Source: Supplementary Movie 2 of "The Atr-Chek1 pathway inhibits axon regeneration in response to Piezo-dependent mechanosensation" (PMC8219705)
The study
The authors cut sensory axons in Drosophila larvae with a two-photon laser and ask how the Atr-Chek1 pathway, known from the DNA damage response, and the mechanosensitive channel Piezo affect regrowth and recovery of function.

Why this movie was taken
It belongs to the behavioural test of recovery after central nervous system injury. Class III da neurons sense gentle touch. Their axon bundles from thoracic segments T1 and T2 were cut in the ventral nerve cord at 72 h after egg laying. This is a wild-type control larva 48 h after injury; other movies show other genotypes or 8 h. An eyelash touches the injured segments (T1, T2), then the uninjured ones (T3, abdominal A1). On-screen text gives the segments touched and the authors' score: 0 no response; 1 stop or hesitate; 2 recoil or turn; 3 one step back; 4 two or more steps back. No fluorescent marker is described for this view. Touch strength, frame interval and scale are not stated.

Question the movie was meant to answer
How does a wild-type larva respond to gentle touch on injured and uninjured segments 48 h after the axons were cut?

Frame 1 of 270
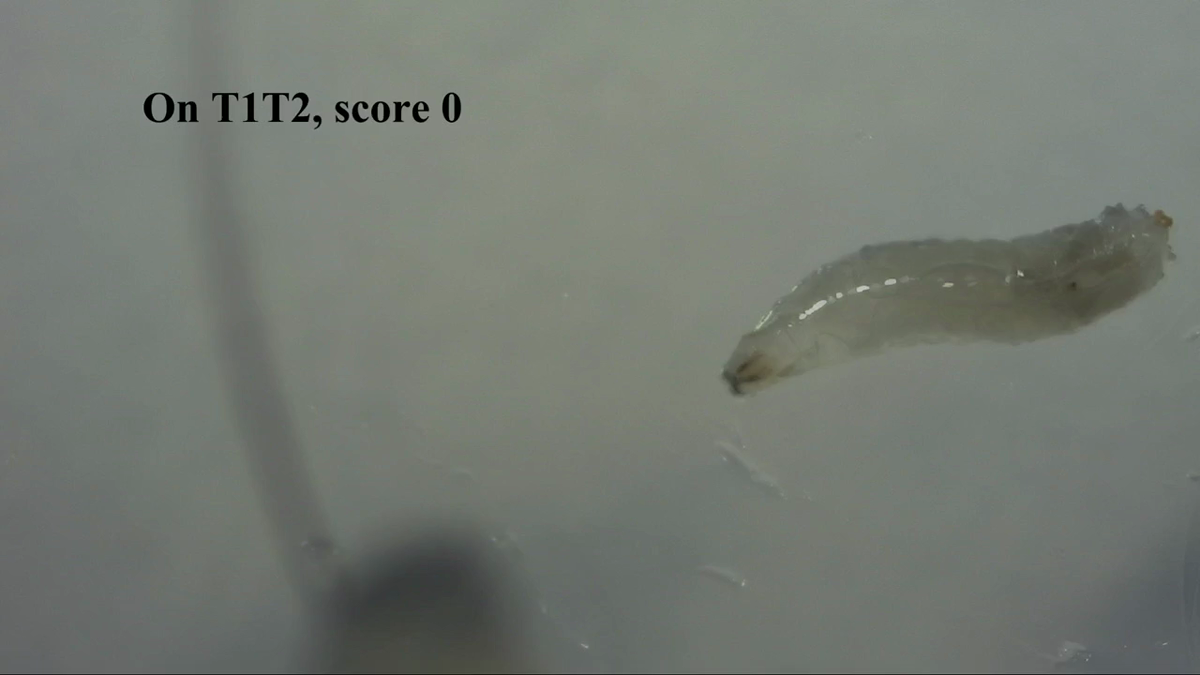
The larva is an intact touch-reflex circuit with one selected break in it. Class III da neurons spread their dendrites beneath the epidermis of each segment, and their axons run to the ventral nerve cord. From other work, gentle touch opens mechanosensitive channels such as NompC in these dendrites, and the spikes reach central interneurons that interrupt forward crawling, so the animal pauses, turns its head away or backs up. Here the T1 and T2 axon bundles were cut inside the nerve cord 48 h earlier. The cell bodies and dendrites lie outside the cut, in the body wall, so these neurons may still detect touch but be unable to pass it on unless their axons have regrown and reconnected. T3 and A1 serve as within-animal controls, testing whether the central and motor circuits still work.

The larva has not yet been touched: the eyelash is well ahead of it, out of focus. The dark mouthparts mark the head, which points toward the eyelash, with T1 and T2 just behind it. The body is extended and gently curved, but one frame cannot show whether it is crawling. The caption's score of 0 is the authors' verdict on the coming T1/T2 touch, not a response visible here.

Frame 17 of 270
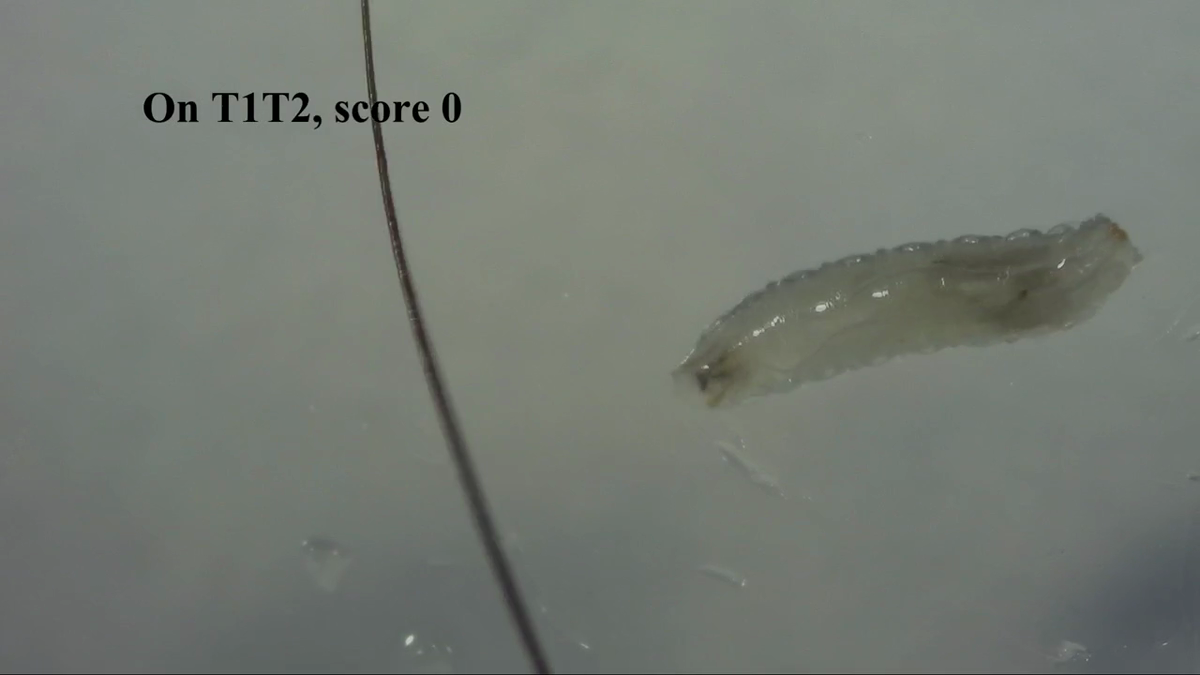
The larva is crawling forward, so its motor circuits are working before any touch arrives. The head first stays almost in place, with the front segments becoming shorter and blunter, then it advances, and the tail is drawn forward toward the end of the interval. By then the cuticle is thrown into small folds along the back, especially in the rear half, as expected when body-wall muscles shorten segments. From other work, forward crawling is driven by contraction waves that start at the tail and run to the head, paced by central circuits and tuned by proprioceptors. This is probably part of one such stride, although I cannot follow a complete wave.

The eyelash has been lowered into the larva's focal plane but remains clear of the head, so none of this movement is a touch response. It sets the baseline: if touch on T1/T2 is not relayed, this crawling should continue uninterrupted.

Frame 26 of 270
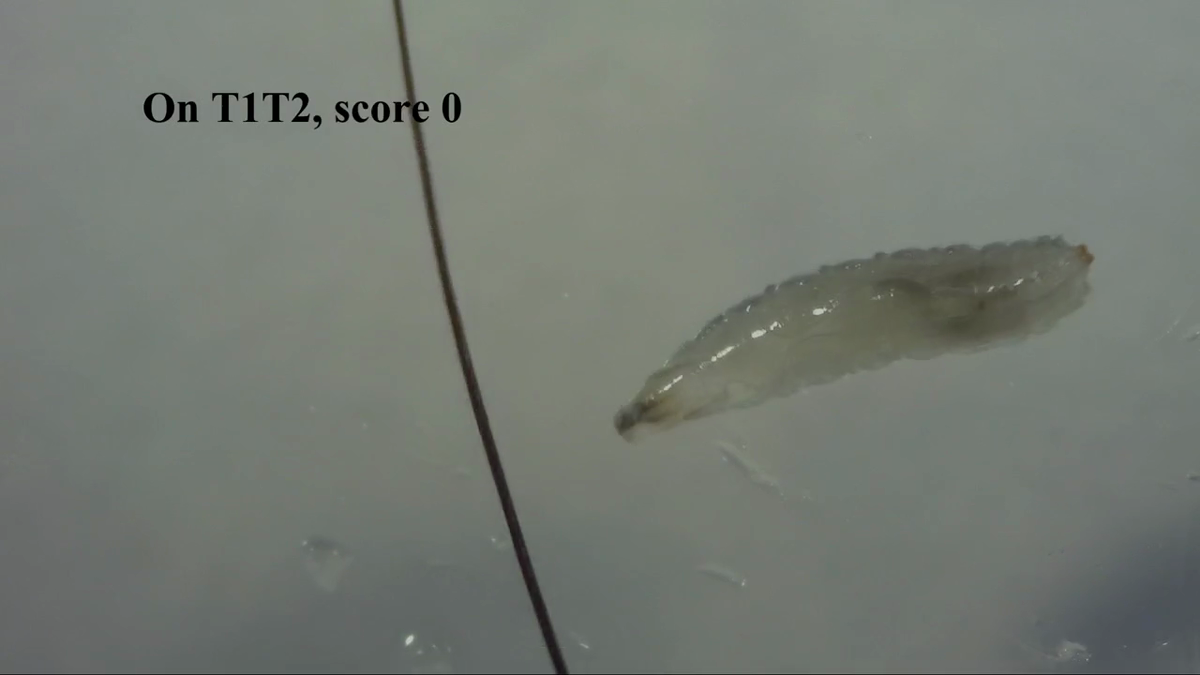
The larva is still crawling forward undisturbed, and its front end is now reaching into the next step. The head and T1/T2 region, blunt at first, pushes forward and narrows into a tapered cone, with the dark mouthparts carried to its tip. The larva has a fluid-filled body, so squeezing or narrowing one part can lengthen another; body-wall muscles acting on this hydrostatic skeleton probably drive the extension.

The tail moves forward over the same interval, but only about half as far as the head, so the body also lengthens by roughly 7%. Earlier work divides a stride into a piston phase, in which head and tail advance together at nearly constant body length, and a wave phase, in which contraction travels toward the head (PMC9199175). The shared advance fits the piston phase, with an active reach of the front probably added to it. I cannot resolve the wave or the gut's own movement here.

The eyelash remains just ahead of the head without contact, so the cut T1/T2 touch pathway is still untested.

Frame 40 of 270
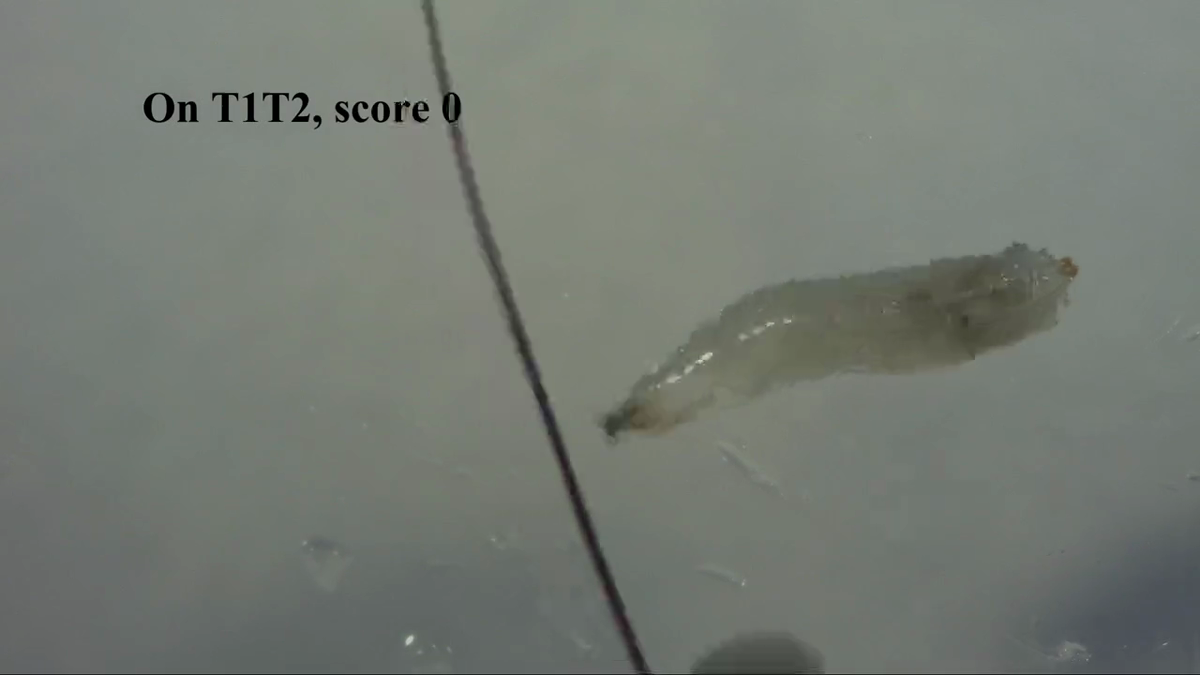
The larva moves its front and tail in turn, as expected within a crawling stride. First the head pulls back slightly and the segments just behind it become blunt, while the tail keeps moving forward, so the body shortens from both ends. The tail then stays almost in place as the front narrows and pushes the mouthparts beyond their earlier position, a faster phase than the blunt pause. Longitudinal muscles probably cause the shortening, with the mouth hooks gripping the surface. Relaxation and narrowing of the front segments then probably let internal fluid pressure extend the head, although neither muscle activity nor hook grip can be seen here.

The eyelash approaches but still does not touch the larva, so the brief head withdrawal is not evidence of touch sensation. This matters for scoring: spontaneous retraction could resemble a small hesitation or recoil, so a real response must follow contact and break this rhythm.

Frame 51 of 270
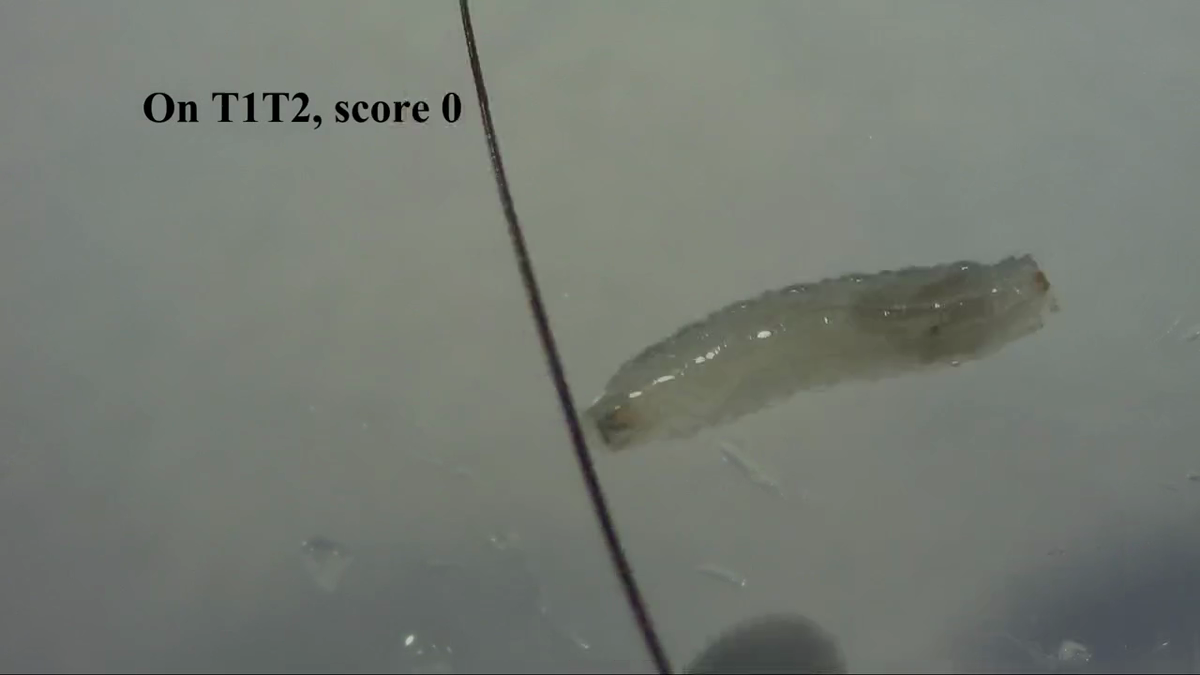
The larva completes one crawling stride and starts the next. The mouthparts stay almost fixed, probably because the mouth hooks grip the surface, while the thoracic segments behind them change from a narrow cone to a broad, blunt end. The broad region moves forward from mid-body until tissue bulges slightly past the mouthparts, giving the clearest sign so far of a contraction wave reaching the head: muscle shortening and displaced body fluid would both thicken the front in this way. The tail barely moves during this filling, then slides forward quickly at the end. This repeats the earlier pairing of a blunt front with an advancing tail, supporting a regular stride rhythm.

The eyelash closes in and now lies against or just ahead of the head tip, though contact is not certain. The larva shows no recoil or turn yet. The blunt front is not one, since it developed gradually before the eyelash arrived. T1/T2 themselves have not clearly been touched.

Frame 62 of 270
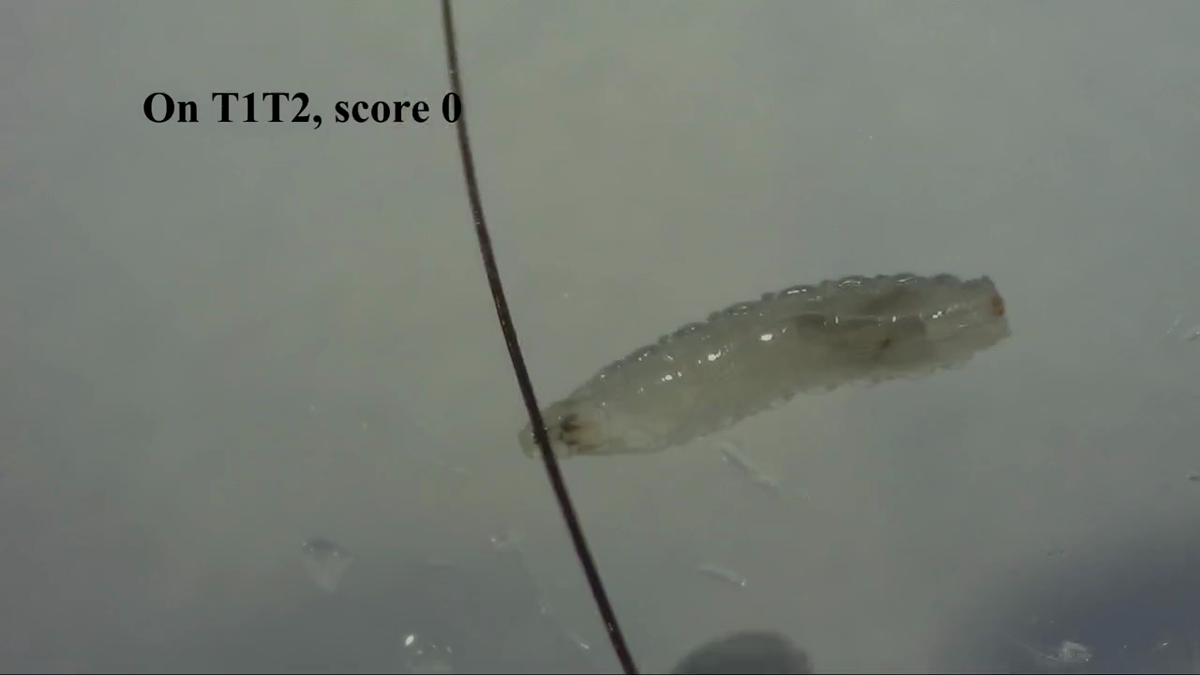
The larva keeps crawling as the eyelash crosses its front end, showing no pause, turn or retreat that would indicate the touch signal has reached the crawling circuit. It first barely moves, as in earlier blunt phases, so this is probably part of the stride rather than hesitation. The front then narrows and the head pushes under and past the hair, fastest once the two overlap, while the tail also advances. The head gains more ground, so the body lengthens slightly, fitting another coordinated stride.

The hair now lies across the head, probably near its border with T1, and flexes as the head passes. This fits the authors' score of 0 and a T1/T2 touch pathway still disconnected centrally at 48 h. It does not prove that: the contact may be too light, or not squarely on T1/T2. The head also has its own mechanosensory organs, not targeted by the cut, yet any input from them did not visibly interrupt crawling.

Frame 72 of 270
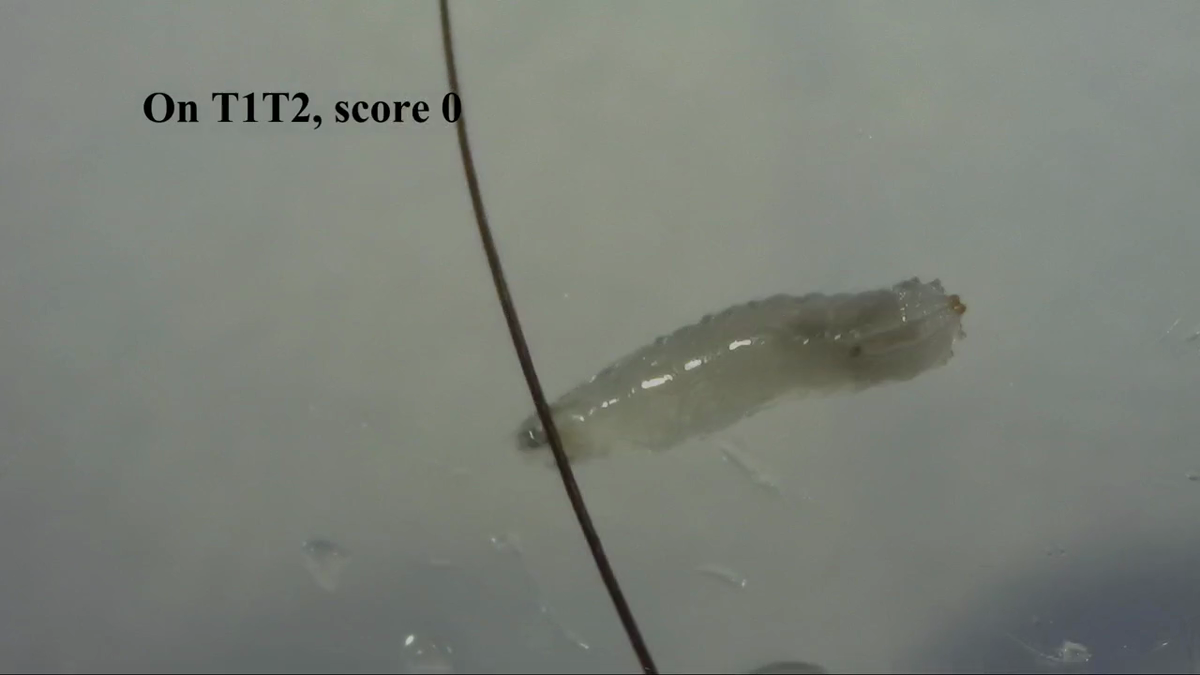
The larva keeps its stride rhythm under the eyelash, so touch near the head–T1 border is still not visibly interrupting its crawling circuit. The mouthparts thrust forward past the hair, from behind it to well in front. The head tip then pulls back quickly and becomes blunt, staying near that position while the tail keeps moving forward. The body therefore shortens from both ends, and the tail end is gathered into coarser folds, probably because posterior muscles are contracting to begin the next wave.

The head withdrawal follows contact, so it could be read as a weak recoil or hesitation. But a similar small retraction, paired with an advancing tail, occurred before any contact, and the larva shows no clear turn or backward step here. It is more likely the mouthparts' reach-and-pull cycle, in keeping with the authors' score of 0. Failed relay through the cut T1/T2 axons remains a plausible cause, but contact force and its exact segment are uncertain.

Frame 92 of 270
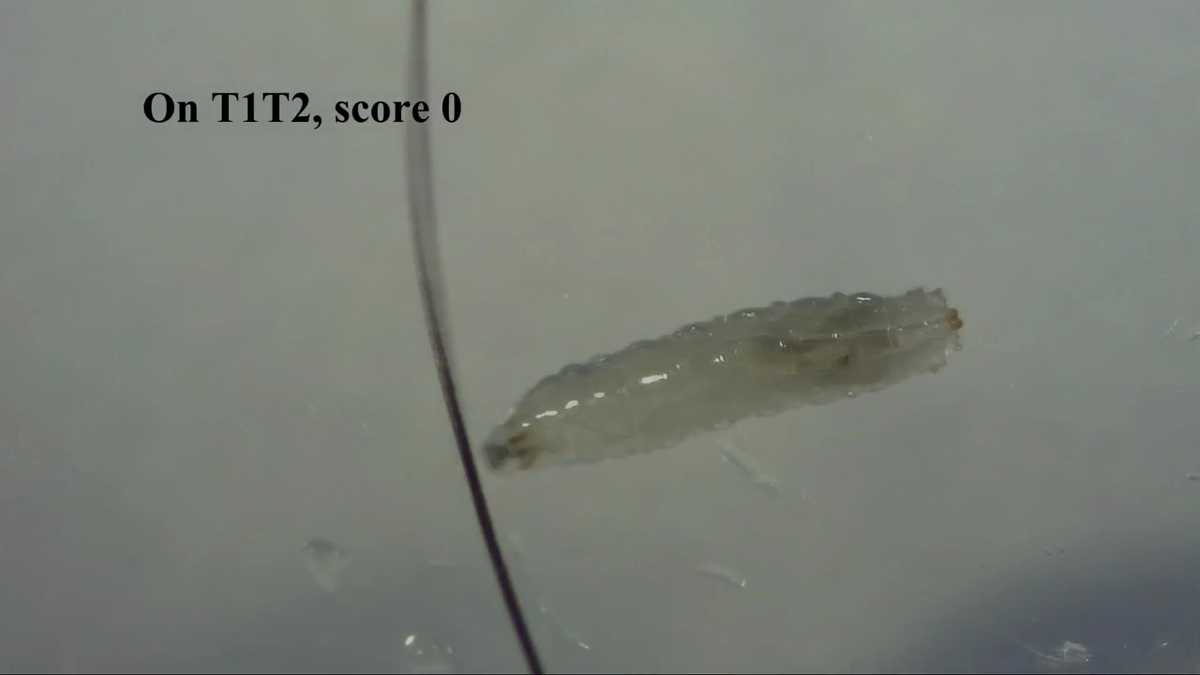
The larva continues its stride while the eyelash presses on its neck, so touch that clearly deforms the body wall still does not visibly redirect the crawling circuit. The mouthparts first extend beyond the hair, then stay almost fixed while the thoracic segments behind them broaden and move forward. The tail hardly moves until a small advance at the end. This is the same filling phase seen before contact, probably a contraction wave reaching a head held by its mouth hooks, so the still head is better read as stride than hesitation, although the hair may also obstruct it.

The hair sits in a sharp constriction near the head–T1 border, with tissue heaped behind it. When it lifts away, the constriction smooths out and the head neither recoils nor turns. That weakens my earlier concern that contact was too light, and fits poor relay through the cut T1/T2 axons. The failure could still lie in sensing itself, and only the T3/A1 test can show whether touch elsewhere engages the motor response.

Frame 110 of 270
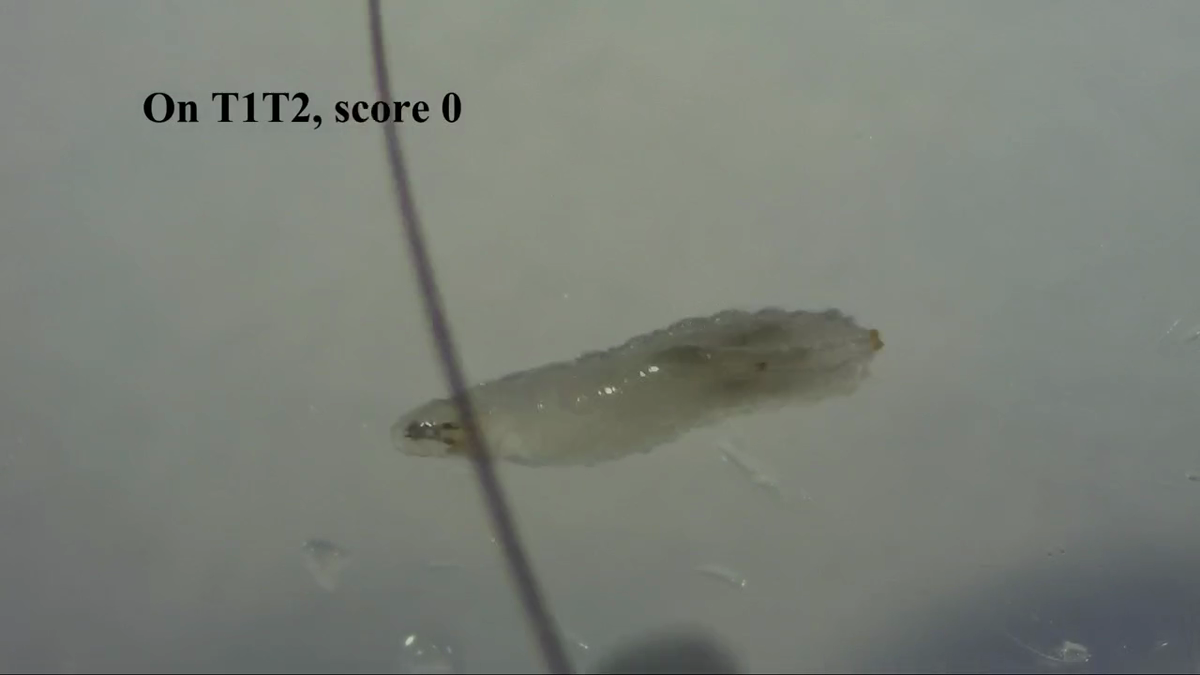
The larva begins another forward stride and carries its head under the eyelash a second time, with no stop or retreat. The broad thorax first narrows while the head sweeps sideways by about 25°, passing through the trunk axis and out to the other side. The mouthparts then thrust forward, fastest as they reach the hair, and the body lengthens. Next the head nearly holds its place while the tail slides forward quickly, shortening the body, and the head gains a little more ground. This matches the sequence seen before any contact, so the hold is probably part of the stride and not a hesitation.

The head sweep begins just after the hair lifts from the neck, so it is the best candidate so far for a weak, delayed turn to the T1/T2 touch. However, it straightens by the end of this interval, the trunk keeps its heading, and the tail goes on advancing throughout, so any such response does not interrupt crawling. It could equally be ordinary steering, or the neck springing back once released. The authors' score of 0 does not count it.

The hair now crosses behind the mouthparts, probably over T1. It is out of focus and no longer dents the body wall, so actual contact is uncertain. This pass therefore adds less evidence for failed T1/T2 relay than the earlier press.

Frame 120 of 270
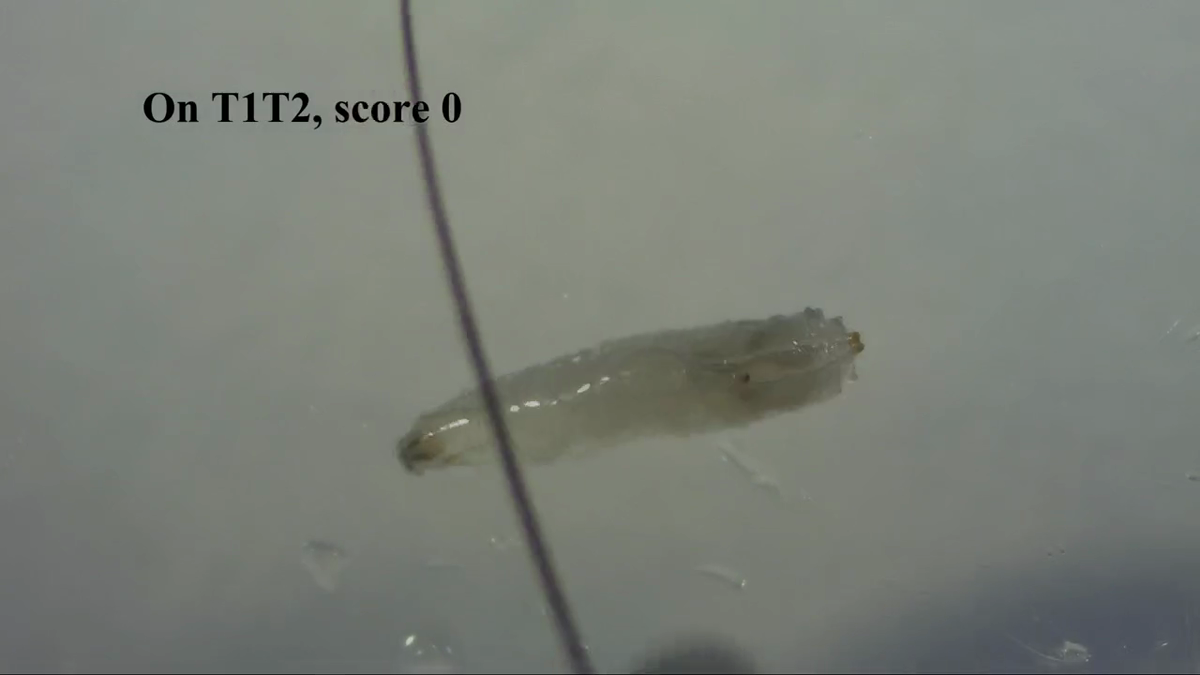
The larva reaches the gripping phase of its stride, still with no clear stop or backward step while the eyelash lies over its anterior segments. The tail slides forward only at the start and then holds. The mouthparts, at first set back inside the translucent head lobe, push to its very tip. The tip then draws back slightly and bends to one side. Protraction and planting of the mouth hooks would produce this order, with the hooks probably anchoring the head for the contraction wave moving up behind it, though neither grip nor wave is resolved.

The late bend and small withdrawal could be a weak turn or recoil. A similar head pull-back occurred before any contact, and the rest of the body does not retreat, so the stride remains the better explanation.

The hair comes into sharper focus and now crosses farther behind the mouthparts, probably over T1/T2. This is better placed for the cut segments, but without a dent, light contact cannot be separated from failed central relay.

